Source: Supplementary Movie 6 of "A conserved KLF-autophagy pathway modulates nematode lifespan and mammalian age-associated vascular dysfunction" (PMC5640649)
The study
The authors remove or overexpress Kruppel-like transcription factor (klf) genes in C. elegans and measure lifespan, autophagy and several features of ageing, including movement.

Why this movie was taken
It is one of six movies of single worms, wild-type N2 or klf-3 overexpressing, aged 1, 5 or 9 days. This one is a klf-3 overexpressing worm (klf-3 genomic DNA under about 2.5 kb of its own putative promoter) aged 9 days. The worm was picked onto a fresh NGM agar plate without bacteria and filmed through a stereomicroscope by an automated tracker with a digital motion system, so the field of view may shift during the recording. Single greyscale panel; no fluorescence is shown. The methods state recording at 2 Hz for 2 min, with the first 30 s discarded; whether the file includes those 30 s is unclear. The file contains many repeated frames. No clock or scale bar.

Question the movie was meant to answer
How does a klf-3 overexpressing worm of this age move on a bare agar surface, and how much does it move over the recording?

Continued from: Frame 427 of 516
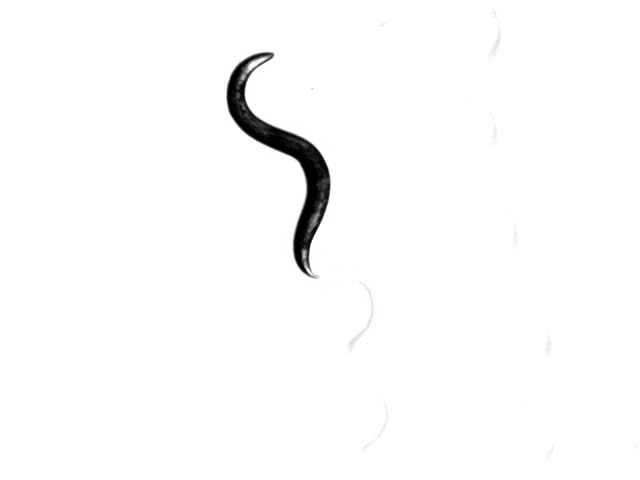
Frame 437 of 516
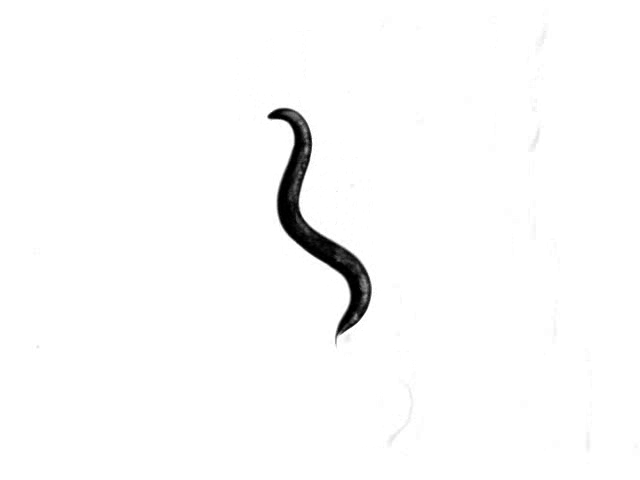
The worm keeps crawling forward, gaining about a tenth of its body length, as its head circuits complete another half-swing. The head uncurls, extends ahead across the body axis, then curls toward the omega-turn side; at the end it hooks mostly sideways with no further forward gain while the tail still creeps on. Inner-side head muscles are probably shortening as their opponents relax. The deep bend made on the previous swing was therefore also ordinary undulation, and is now moving into mid-body.

Measured against the old grooves, the two main bends slip back by a little over half the distance the body advances, so roughly 60% of the wave's travel becomes progress. This is a little less than in the previous interval, and within the variation already seen.

The last bend runs off the tail, whose thin tip swings from one side to the other. Alternation thus reaches the far end of the body, with no sign of weakening late in the recording.

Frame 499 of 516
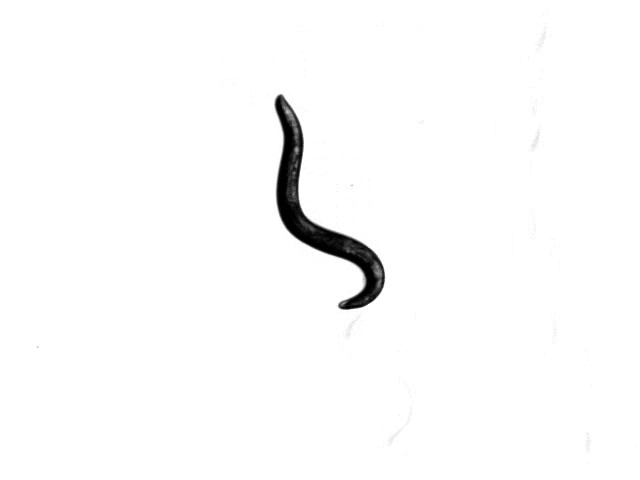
The worm crawls forward once more, then switches to its second long-lasting backing movement. Its head reaches farther toward the omega-turn side, swings across into a deep opposite bend, and the body gains a little under a fifth of its length. Progress then stalls: the deep head bend flattens instead of passing tailward. Next the tail swings out of its fresh groove and curls back across it, the bends travel headward, and the body retreats by about a sixth of its length. Almost all of the forward gain is therefore cancelled by the end of the interval.

Command drive has probably shifted from AVB/B-type back to AVA/A-type motor neurons; no trigger is visible. The deep tail curl repeats that of the first reversal, so posterior muscle still responds strongly late in the recording. The bends slide headward over the agar as fast as during the start of the first reversal, so slip continues.

The thin tail whip, clear during forward crawling, is no longer distinct once the tail leads and looks blunt. No new omega turn is visible yet.

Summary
The worm crawls by passing body bends backward while the agar resists sideways motion. From other work, AVB/B-type motor circuits drive forward crawling and AVA/A-type circuits drive backing; the movie shows only the movements.

The worm first crawls forward about half a body length, with marked slip (frames 1 to about 80). It then backs up for about 1.1 body lengths, with deep tail bends and better grip (about 80 to 250). Partway through, it curls its head against its body, pushes forward briefly and backs out again, an aborted turn (about 165–200). It then completes an omega-like turn to the same side (about 245–287), leaving it facing almost opposite to its first course. It crawls away on a nearly straight path for about one and a half body lengths (289 to about 470), with regularly alternating head swings. A second reversal starts near frame 475 and is still under way, without a turn, at the last frame.

There is no clock. If the file spans two minutes evenly, frames 113, 287 and 499 fall near 26, 67 and 116 s. If it omits the first 30 s, these times would be shorter.

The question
At day 9, this klf-3 overexpressing worm moves through nearly all of the recording. It makes coordinated forward waves, reverses twice and completes a deep turn. Bends reach the tail without consistent fading, and no fatigue is evident. Its body travels roughly three and a half body lengths and ends a little under two from its start, because the first forward run and the last reversal oppose the main direction of travel.

The paper's day-9 wild-type movie, of nearly the same number of frames, shows a worm that bends weakly in one place, travels under one body length and ends about 0.4 from its start. Against day-1 animals, however, the klf-3 worm is slower. The contrast fits better-preserved movement, but there is one worm per condition. The uncertain time base and missing scale prevent a firm speed or millimetres.

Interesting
Traction is reduced. During forward crawling only about 40–70% of the wave's travel becomes progress, against about 85–90% in the day-1 wild-type worm and 75–85% in the day-1 klf-3 worm. In this animal, tightly curved or backing bends often hold better. I am fairly sure of the slip. Surface moisture, shallower bends or an aged cuticle could cause it; film age-matched worms on agar of controlled wetness and measure slip against curvature.

The rhythm is slow although coordinated. A forward cycle takes about 35–40 frames, against about 19 in the day-1 wild-type movie and 22 in the day-1 klf-3 movie; if the movies share a frame rate, this needs no clock. In this movie it would be perhaps 6–9 s. Timestamped footage plus muscle calcium imaging could separate slow motor rhythm from weak muscle.

The worm tries to turn twice, to the same side, and succeeds the second time. The shared side fits the ventral bias known from other work, but the vulva is not visible. Renewed AVA drive, which can abort turns [PMC10617738], or nose contact could explain the first failure. Count aborted turns across genotypes and ages, and image AVA, RIV and SMD activity.

